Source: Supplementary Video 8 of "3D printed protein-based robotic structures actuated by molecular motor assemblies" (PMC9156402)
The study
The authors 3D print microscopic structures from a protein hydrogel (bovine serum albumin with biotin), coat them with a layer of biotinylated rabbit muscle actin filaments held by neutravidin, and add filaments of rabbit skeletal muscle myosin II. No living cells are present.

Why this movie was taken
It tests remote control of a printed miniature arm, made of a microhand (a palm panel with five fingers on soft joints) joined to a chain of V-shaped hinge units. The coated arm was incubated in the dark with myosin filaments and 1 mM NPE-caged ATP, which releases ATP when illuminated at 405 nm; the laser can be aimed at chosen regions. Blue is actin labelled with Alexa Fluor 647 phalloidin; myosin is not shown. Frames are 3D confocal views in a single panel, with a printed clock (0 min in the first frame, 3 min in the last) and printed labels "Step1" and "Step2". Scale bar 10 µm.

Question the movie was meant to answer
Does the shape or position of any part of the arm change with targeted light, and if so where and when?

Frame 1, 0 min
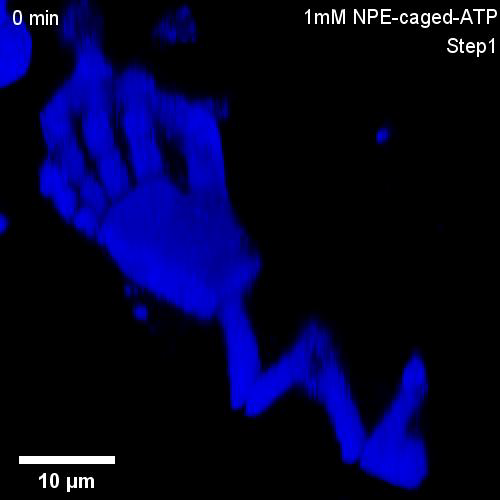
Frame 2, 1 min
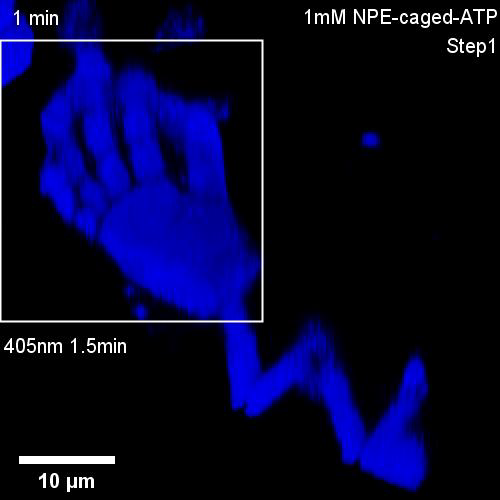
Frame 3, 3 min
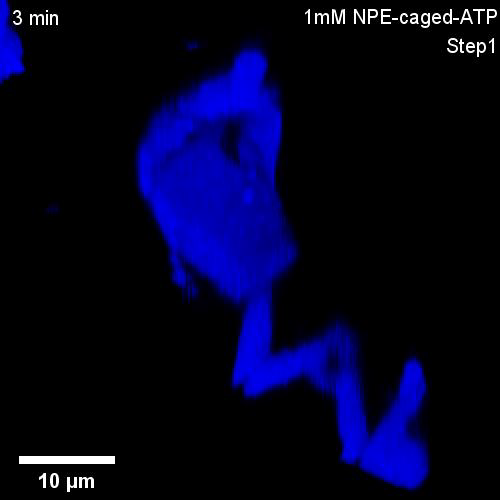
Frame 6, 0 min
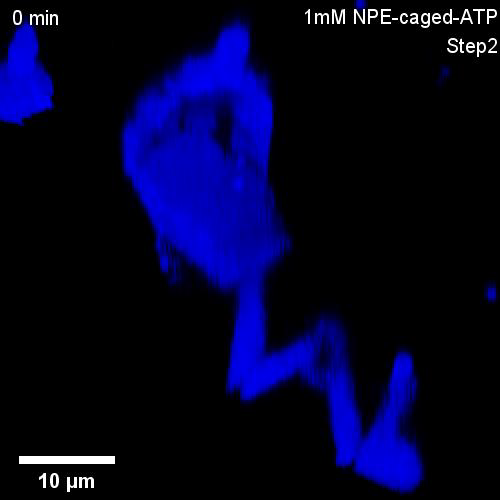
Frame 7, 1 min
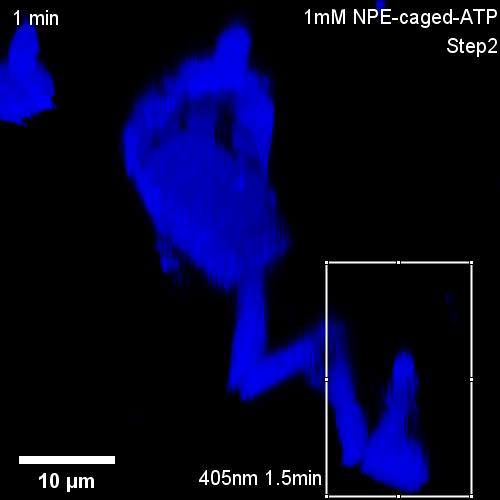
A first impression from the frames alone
Light assigned to the hand is followed by folding of the fingers into a fist within two minutes. Seen: the fingers are spread and unchanged at 0 and 1 min, then gathered and folded along the palm's far edge at 3 min, while the palm keeps roughly its size. Known: NPE-caged ATP fuels myosin only after photolysis. Inference: freed ATP started myosin cycling in the actin coat, and the soft finger joints turned that pull into folding. A cell-free printed gel is thus switched from rest to grip by light.

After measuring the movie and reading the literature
Light makes a printed protein hand curl
After violet light was aimed at the hand of one microscopic printed protein arm coated with muscle proteins, its fingers curled inwards between the 1-minute and 3-minute images; the authors already report this, and parts of the arm outside the lit box bent too.

What cannot be tested comes first: there is one arm and one hand-targeted light event, no image between 1 and 3 min, no myosin image, and no movie of light without caged ATP, without myosin, or of a long dark wait. Cause and mechanism are therefore inferred, partly from the paper's controls.

What is seen is clear. The hand is still during the dark minute (mask overlap 0.955), different after the illuminated interval (0.300), and still again to 5 min (0.97), while the base moves by no more than 0.1 pixel. Projected hand area falls from 420 to 304 µm2, reach from the wrist from 37.0 to 26.5 µm, and the gaps between fingers close (solidity 0.72 to 0.90) at unchanged brightness. Palm width falls only about 5%, so the first reader's "roughly its size" holds and simple shrinkage or tilt is not enough. "Fist" is a little strong: a fingertip projects and a gap remains.

The reader's mechanism remains the best explanation. Ordinary ATP curls the hand within 2 min and the same arm design over 18 min. In the paper, 405 nm light does not contract an actin patch lacking myosin, and longer exposure gives larger pillar displacement. Light damage is admitted by the authors and is not excluded on the arm itself, but is unlikely.

The finding is what the authors made the movie to show: the text describes stepwise arm and hand movements guided by light, and Fig. 4i prints these frames. Three repeats are stated. Earlier work switched on actomyosin contraction locally with light through blebbistatin. Nothing is left as new in the hand folding, so it scores low.

One detail is unremarked in the passages read. In both light events, movement is not confined to the lit box. In Step 1 the arm below the box bends: the distal segment's tilt goes from 20.5 to 7.6 degrees, and upper hinges move while the lowest stays put. In Step 2 only the base end is lit, yet the hand closes further and one separate neighbour shortens by about 2.8 µm. Spread of freed ATP would explain this; stray light, pull through the arm or a partial view could too. The angle at the hinge nearest the hand did not change clearly. Framing also changes between Step 1 and Step 2, so positions should not be compared across them, and the paper's "within 1 min" is not resolved by this movie.

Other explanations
(1) Photothermal or photodamage shrinkage at 405 nm (about 5%). For: admitted photodamage; palm width -5%. Against: no contraction without myosin; -5% palm width cannot give -28% area; the unlit arm bends. (2) Apparent folding from tilt of the whole hand in projection (about 3% as sole cause; contributes to the swing). For: axis turns 27 deg, palm width -5%. Against: finger gaps vanish and reach falls 28% while the palm nearly keeps its size. (3) Spontaneous folding in the dark (about 2%). For: no matched dark control. Against: 0.5-1.5 h incubation before imaging and no change over frames 1-2. (4) Drift, focus, bleaching or view change at frames 2-3 (under 1%): base shift 0.1 px or less, intensity steady.

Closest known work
PMC9156402 (source, opened in parts): same finding, nothing left as new in the hand folding. PMC5067607 (opened, passages): light-activated local contraction of actomyosin gel; blebbistatin inactivation at 488 nm, no printed skeleton. PMC5007339 (opened, passages): 405 nm blebbistatin inactivation contracts a 2D actin layer locally; no caged ATP, no object moved. PMC11077706 and PMC12564213 (abstracts only, not opened): printable motor-protein muscle patterned by UV laser; review of actomyosin devices. What the paper leaves unremarked: motion outside the lit box.

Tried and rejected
Middle-segment slope fit jumped from -41 to +13 deg by catching other segments; discarded for hinge landmarks. Landmark angle at hinge A was noisy (40-47 deg, no clear Step 1 change: 46.5 to 44.0), so it does not show that hinge A itself folds; the angle at apex C opens (49.7 to 57.1) in projection. First scale-bar rows hit the text; corrected to 96 px. Apparent reopening between frames 5 and 6 rejected because framing changes. Frame 7 and frame 2 object values in a check are split by the drawn box and not used. Finger counting by profile did not recover all five fingers even in frame 2 (maximum 3), so only the loss of gaps is claimed.

